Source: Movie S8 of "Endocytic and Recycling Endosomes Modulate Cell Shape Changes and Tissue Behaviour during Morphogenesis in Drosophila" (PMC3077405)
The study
In dorsal closure, a gap in the dorsal epidermis, filled by a second epithelium called the amnioserosa (AS), is closed. The authors use dominant negative (DN) Rab5 to block endocytosis and DN Rab11 to block recycling, in the AS or the epidermis, and follow cell shapes and tissue movements.

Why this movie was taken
It shows a living embryo with both DN proteins expressed together in the AS (c381GAL4 driver), to compare with wild type and with each DN alone. Ubi-DE-CadherinGFP (white) is expressed throughout the embryo and marks the apical cell outlines. Embryos are mounted at stage 13, dorsal side to the coverslip, at 24°C; about 50 z-sections 1 µm apart were collected every 2 min. Single panel; the printed clock runs from 0 to 246 min. Scale bar 50 µm. The DN proteins themselves are not visible.

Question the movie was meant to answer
When endocytosis and recycling are both blocked in the AS, what do AS cell shapes look like over time, and how does dorsal closure proceed?

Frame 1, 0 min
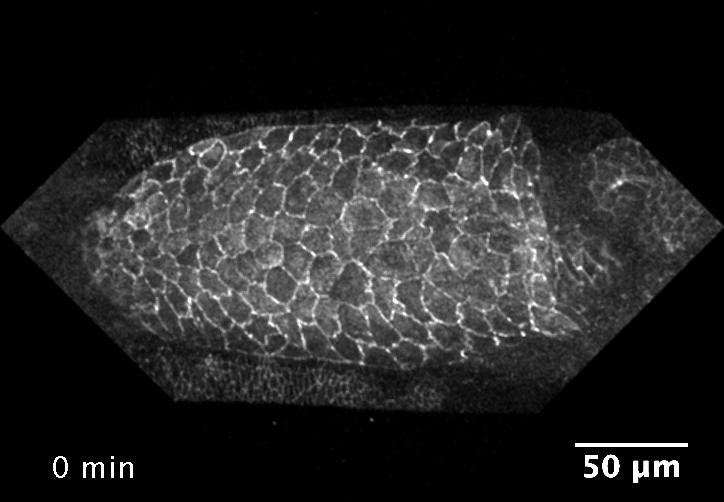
Two epithelia share this dorsal surface: large, flat amnioserosa (AS) cells fill a gap in the epidermis, whose much smaller cells flank it. In normal closure, AS cells pulse, contract apically and eventually leave the surface. Their pull acts with the epidermis's supracellular actomyosin cable and with zippering at the gap's ends to bring the two flanks together. As AS apices shrink, their junctions must shorten, so surface membrane and E-cadherin have to be removed or reorganised. Rab5 supports uptake into early endosomes, while Rab11 returns recycled cargo to the surface. DN Rab5 should therefore favour retention of membrane and cadherin, and DN Rab11 should limit their return. Expressing both in the AS asks whether the opposing defects offset each other or add up.

Closure is at an early stage here. The AS is still a broad sheet, roughly 215 by 105 µm, and appears continuous. Its central cells are mostly polygonal but unequal in apical area, and those near the flanks are narrower. Many junctions are fairly straight and others bend, so there is no sign of extreme membrane excess across the tissue. E-cadherin is patchy along the junctions, with haze over some apices. That could reflect altered trafficking, but one frame without a control cannot establish it.

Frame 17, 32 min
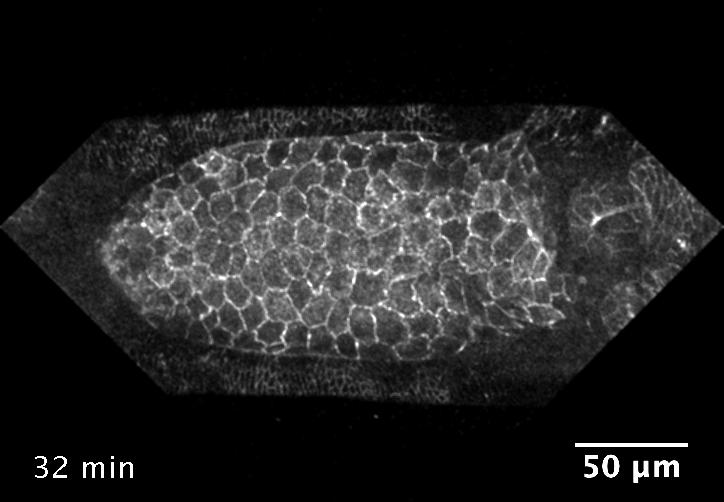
Dorsal closure is under way despite the double block, but it has only just begun. The flanks have converged slightly, narrowing the AS from about 108 to 100 µm while its length changes little, and more of the small-celled epidermis has come into view beside one flank. The AS remains a continuous sheet, with no obvious zippering yet.

Many AS cells have become more compact and more even in apical size. The slanted, elongated cells along one flank are now rounder polygons, and the epidermal margins have become smoother. This fits AS contraction together with tension along the epidermal edge, probably from its actomyosin cable, although neither actin nor myosin is labelled.

Most AS junctions stay fairly straight as the apices compact, so junction length is probably being adjusted without a large excess of membrane. This is compatible with the two trafficking defects partly offsetting each other, but incomplete inhibition or weak early expression could look the same. At the blunt end, cells rearrange or come into focus as the curved surface shifts.

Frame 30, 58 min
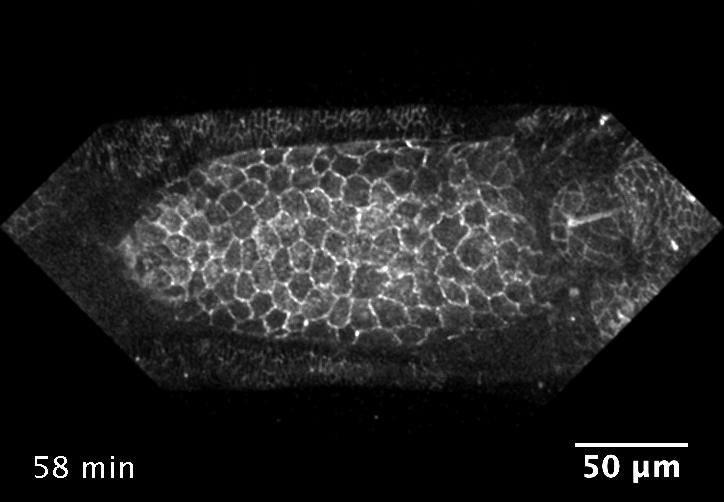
Closure is progressing through convergence of the flanks. The AS narrows from about 100 to 89 µm, slightly faster than before, and its tapered end draws inward by roughly 9 µm. That end could be the start of zippering, but no epidermal seam is visible and the curved surface may contribute.

AS cells still change apical area actively. Near the blunt end, a large cell shrinks in the last 10 min or so while its neighbour enlarges. This reciprocal change suggests pulsatile contraction, probably driven by medial actomyosin, with contracting cells stretching adjacent ones. Slanted cells at that end's flank also become rounder polygons, so some of the narrowing reflects reshaping as well as apical contraction.

Most junctions remain short and fairly taut, with only local bends, and the sheet stays continuous. Blocking both pathways has therefore not visibly stopped force transmission or junction remodelling so far, consistent with offsetting defects or incomplete inhibition.

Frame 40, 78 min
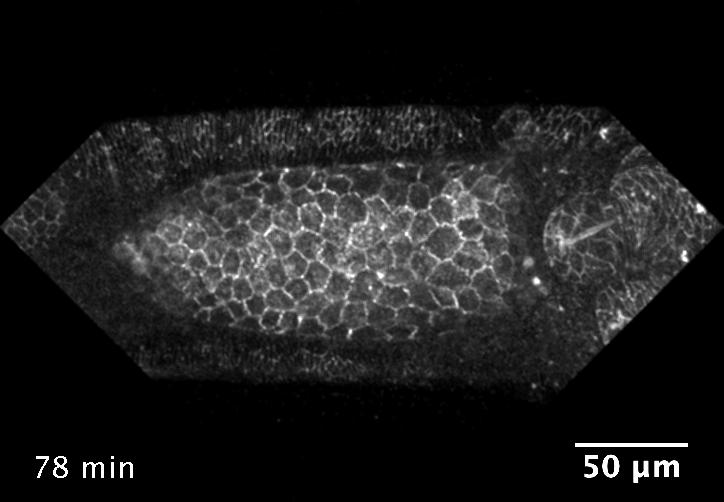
The flanks are converging a little faster: the AS narrows from about 89 to 78 µm in 20 min. The two ends now contribute too. The tapered end sharpens into a point, and resolvable AS cells withdraw from the blunt end by roughly 15 µm. The sharpened corner fits early zippering, but no epidermal seam is resolved and curvature may hide cells there. One flank appears to do nearly all the advancing, but the embryo probably rolls slightly, since the opposite epidermis shifts the same way.

The AS cells still pulse. Near the blunt end, one cell expands by 62–64 min and is smaller and rounder by 68 min, while its large neighbour also becomes compact. Local pulses therefore run within a slower net loss of apical area.

Most junctions still shorten without marked folding, and the margin stays smooth, so tension persists across the sheet. The double block has not visibly stalled closure, consistent with offsetting defects or incomplete inhibition.

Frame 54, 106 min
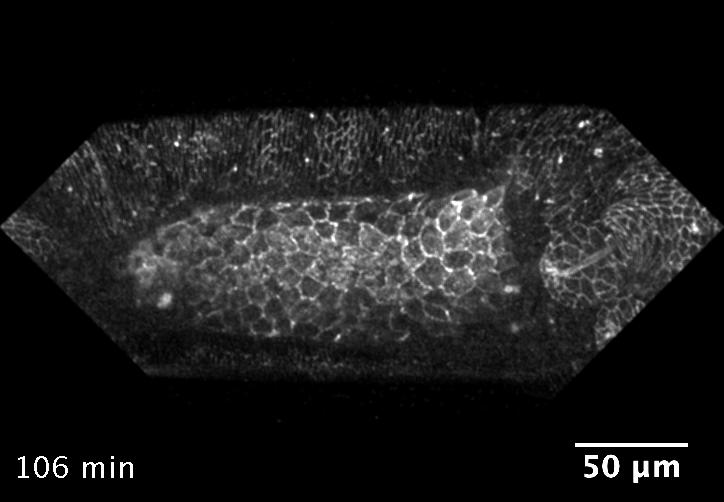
Convergence of the flanks continues at about the same pace: the AS narrows from roughly 78 to 61 µm in 28 min, while its length barely changes. One epidermal margin again appears to do the advancing, but structures beyond the blunt end shift about 12 µm the same way. Embryo rolling therefore explains much of this asymmetry, and both flanks may be closing. The tapered end becomes rounder and still shows no seam, which weakens my earlier suggestion of zippering there.

AS behaviour is becoming uneven. From about 88 min, cells at one corner of the blunt end crowd together, and their corner is drawn to a point where it meets the epidermis. Some junctions now bow outward and carry stronger E-cadherin signal, while cells along that margin flatten parallel to it. This probably reflects local compression with cadherin packed into shorter junctions, although slowed removal by DN Rab5 could contribute. Elsewhere most junctions stay fairly straight and the sheet remains continuous, so the double block has not stalled closure.

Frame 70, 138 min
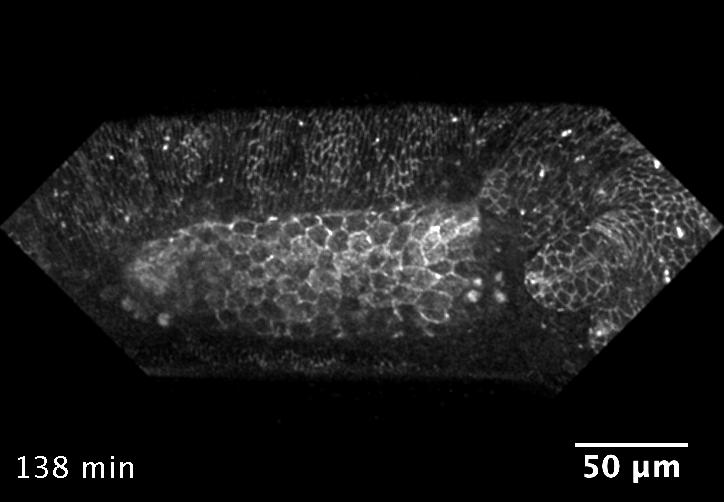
Closure slows and the nearer flank stalls. The AS narrows from roughly 61 to 52 µm in 32 min, about half the previous rate. The nearer epidermis advances about 4 µm before about 122 min, but the epidermis beyond the blunt end moves about 3 µm with it, so most of that step is rolling; afterwards it makes no net progress beside the middle of the AS and slips back 2-3 µm near the tapered end. The dim far margin only begins to edge inward. The blunt end retreats by about 11 µm, but structures beyond it move about 7 µm the same way, so AS shortening and displacement cannot be fully separated. There is no epidermal seam.

Two bulging lobes with E-cadherin-rich tips now lie beyond the blunt end. They are probably the paired posterior spiracles, organs of the eighth abdominal segment (PMC4521708), which would make this the tail end.

The crowded corner there is no longer drawn outward but stays sharp as its cells elongate toward the epidermal junction. E-cadherin thickens into a bright knot from about 122 min, then lies partly along a straight streak. Crowding and junction shortening probably concentrate it; poor removal through DN Rab5 could add to this. Elsewhere the AS cells remain compact with mostly straight junctions, except toward the tapered end, where outlines are becoming hazy.

Round bright bodies accumulate beside the blunt end. They may be extruded AS cells or hemocytes with engulfed debris, but no cell is clearly seen leaving the sheet.

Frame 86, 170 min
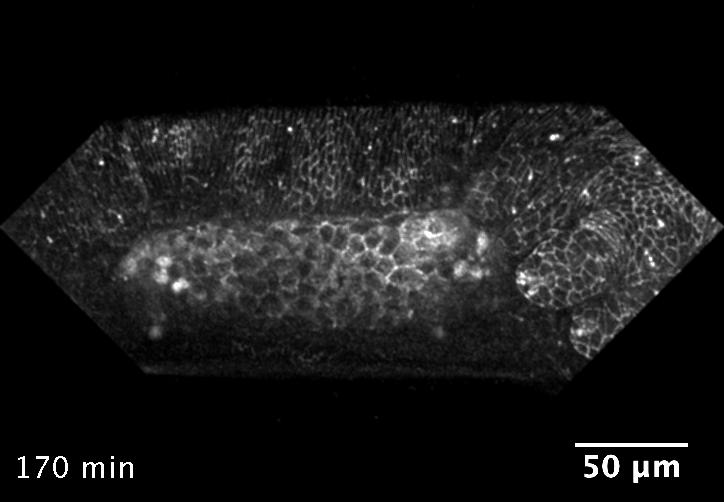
Closure keeps slowing and now depends mainly on the far flank. The AS narrows from roughly 52 to 45 µm in 32 min with little change in length, as the dim far margin moves inward by about 5 µm. The nearer epidermis makes almost no progress beside the middle of the AS until about 154 min, then advances 3-5 µm. Near the tapered end it slips back about 3-4 µm by 154 min, more than the roughly 1 µm that the tail shifts the same way, and does not recover by 170 min. The AS there is probably pulling less, although rolling and slanted movement could contribute. Tail epidermis moves about 4-8 µm toward the AS, but no seam has formed, so zippering still cannot be shown.

The crowded tail-side corner reorganises most. Its E-cadherin knot persists, and by 170 min the pointed corner has rounded into a compact mound of cells around it. This probably reflects local contraction and buckling, perhaps with inward folding; poor cadherin removal could help the knot persist. Elsewhere AS cells remain small polygons, but their junctional E-cadherin fades toward the tapered end and along the far side while outlines near the tail stay fairly sharp. General bleaching would not give this gradient; sinking, curvature out of focus or loss of cadherin from junctions could.

The bright bodies repeatedly change position and also gather at the tapered end. That mobility favours hemocytes, probably carrying engulfed debris, over stationary extruded AS cells.

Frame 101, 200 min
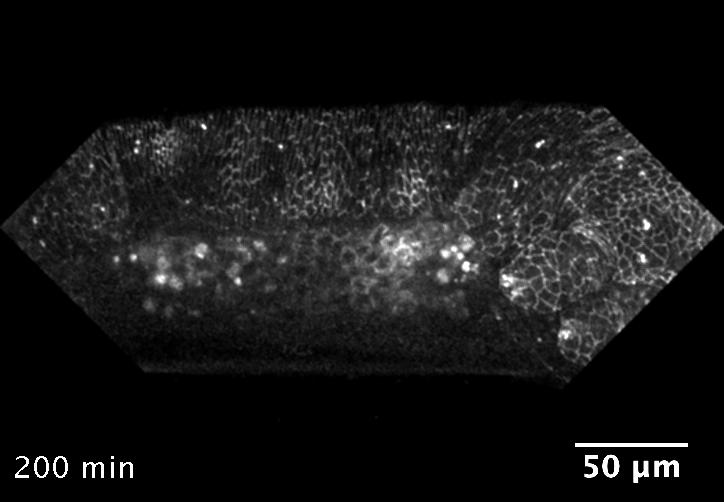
The AS is losing its coherence as an epithelium, or sinking inward, before the flanks visibly meet, while the nearer epidermis starts to move again. That sheet advances about 8 µm in 30 min, as the tail shifts only about 1-2 µm toward the same midline, so much of this is probably true closure, although the trunk could still roll. No seam forms.

Loss of junctional E-cadherin spreads from the already hazy tapered end. At about 180-184 min a bright curved line appears there, as if the sheet folds, and the remaining outlines give way; the middle follows, until by 200 min recognisable outlines remain mainly near the blunt tail end. Sinking beyond the imaged depth, junction breakdown and cell death could each contribute. Epidermal advance while the AS dissolves suggests a force that does not need an intact AS sheet, perhaps the epidermal cable, or inward traction from sinking AS.

Near the tail, the compact mound reorganises: its E-cadherin streak branches from about 184 min into small, irregular cell outlines and shifts roughly 15 µm away from that end. Local contraction or infolding probably continues there, while the epidermis beyond moves about 5-7 µm the same way.

Rounded bright bodies spread through the tapered half just where outlines disappear. This makes my earlier preference for hemocytes less secure: some could be dying or extruded AS cells, or their engulfed remains.

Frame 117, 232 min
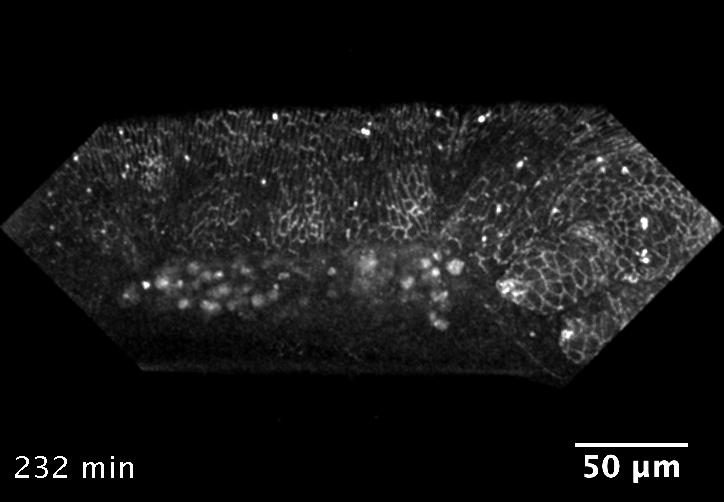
The AS has nearly vanished as a recognisable epithelium, although the gap is still unsealed. Its last cell outlines, at the tail end, gather around the E-cadherin streak, which compacts and fades from about 216 min; by 226-232 min only a diffuse haze remains. That fits local contraction and sinking, perhaps with junction breakdown or cell death, and makes effective traction by an intact AS sheet unlikely.

The nearer epidermis nevertheless advances faster than before: about 14 µm in 32 min, or roughly 0.45 µm/min, steadily through the interval and along its whole length, carrying its elongated cells as a sheet. The tail moves only about 1 µm the same way, so this is probably true closure for the most part, though local rolling of the trunk is not excluded. The epidermal cable could supply the force; an inward pull from sinking AS, or release from a sheet that had come to resist, could also contribute. No seam forms.

Rounded bodies, some lumpy, multiply and rearrange where the AS was. This again favours hemocytes gathering and engulfing debris, though dying AS cells remain possible. Completed closure is therefore not shown, and any early offset between the two blocks did not visibly preserve the AS to the end.

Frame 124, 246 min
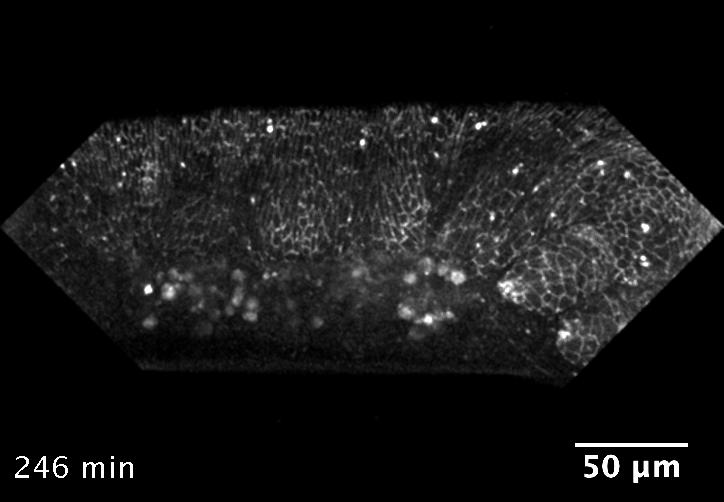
The epidermis keeps advancing after the AS has ceased to be a recognisable sheet, but the movie ends with the gap unsealed. The nearer sheet moves about 6 µm in 14 min, hardly slower than before, and bright spots within it travel with its cells, so the whole sheet is moving, not just its edge. The tail shifts only about 1-2 µm, which favours true advance, although the trunk could still roll. Its elongated cells suggest continuing tension, perhaps from the epidermal cable; traction from sunken AS remnants is possible.

The haze at the site of the last AS outlines dims further, consistent with sinking, cell breakdown or clearance. The rounded bodies rearrange within minutes and spread into looser groups, again favouring hemocytes carrying debris, but dying AS cells are not excluded.

Overall, the doubly blocked AS supports near-regular cell shapes and early convergence, then loses its outlines before visible closure. Any offset between the defects is therefore partial or temporary, or inhibition strengthened over time.

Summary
Dorsal closure couples two epithelia. AS cells contract and pull inward while the epidermis, known from other work to carry an actomyosin cable, is drawn over them. Shrinking AS apices must shorten their junctions, which should require E-cadherin and membrane turnover through Rab5 and Rab11.

With both blocked in the AS, the cells still became rounder and more even polygons by 32-58 min, and some changed apical area reciprocally. The AS narrowed from about 108 to 89 µm by 58 min, then fastest to 61 µm by 106 min, before slowing to about 45 µm by 170 min. From about 88 min, cells crowded at a corner of the blunt end, where E-cadherin formed a knot; this is probably the tail end, because paired lobes like posterior spiracles lie beyond it. The nearer flank stalled from about 122 to 154 min and slipped back beside the tapered end, while the far margin moved in. AS outlines faded from the tapered end toward the tail, and by 232 min none remained clear. Rounded bodies gathered there. As the AS vanished the nearer epidermis sped up, advancing about 8 µm at 170-200 min, 14 µm at 200-232 min and 6 µm by 246 min, with little tail movement. No seam formed.

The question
The movie answers this partly. AS shapes are clear for the first two hours: mostly compact polygons with fairly straight junctions, without widespread folding (0, 58 and 138 min). Crowded, irregular cells are local to the tail-side corner. Closure starts, progresses substantially, nearly stalls, then resumes on one flank as the AS loses its outlines; at 246 min the gap is still not visibly sealed, and later closure or failure is unknown. In the paper's other movies, the wild-type, Rab11-DN and two Rab5-DN embryos all draw the gap's ends into points or seams and bring the flanks together or nearly so, more slowly and with puckering in Rab5-DN. The doubly blocked cells resemble Rab11-DN in being small and rounded, whereas many wild-type cells are elongated and Rab5-DN junctions look brighter. Shapes are therefore near-regular but not simply wild-type, and the missing seam and early AS loss argue against full mutual rescue. This compares one or two embryos each; weak early inhibition, rolling and the blurred far margin limit it.

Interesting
1. AS outlines disappear progressively from the tapered, probably head-side, end toward the tail (about 110-230 min). This could be ordered sinking, junction breakdown or cell death. I am fairly sure of the order but not the cause, because curvature affects focus. Deeper stacks with membrane and caspase reporters, compared with wild type, would separate these.

2. The nearer epidermis moves fastest relative to the tail after the AS has dissolved (200-246 min, about 0.45 µm/min). The epidermal cable may now drive closure, perhaps freed from a stiff or adherent AS, or sunken AS may still pull. The movement is well supported, its cause is a guess, and local rolling is possible. Laser cuts of the cable and of AS remnants would test this.

3. Rounded bodies collect and rearrange where the AS was (138-246 min). They are probably hemocytes carrying AS debris, with moderate confidence; dying AS cells or exposed yolk spheres remain possible. A hemocyte marker plus an AS-specific label would test this, as would removing hemocytes.

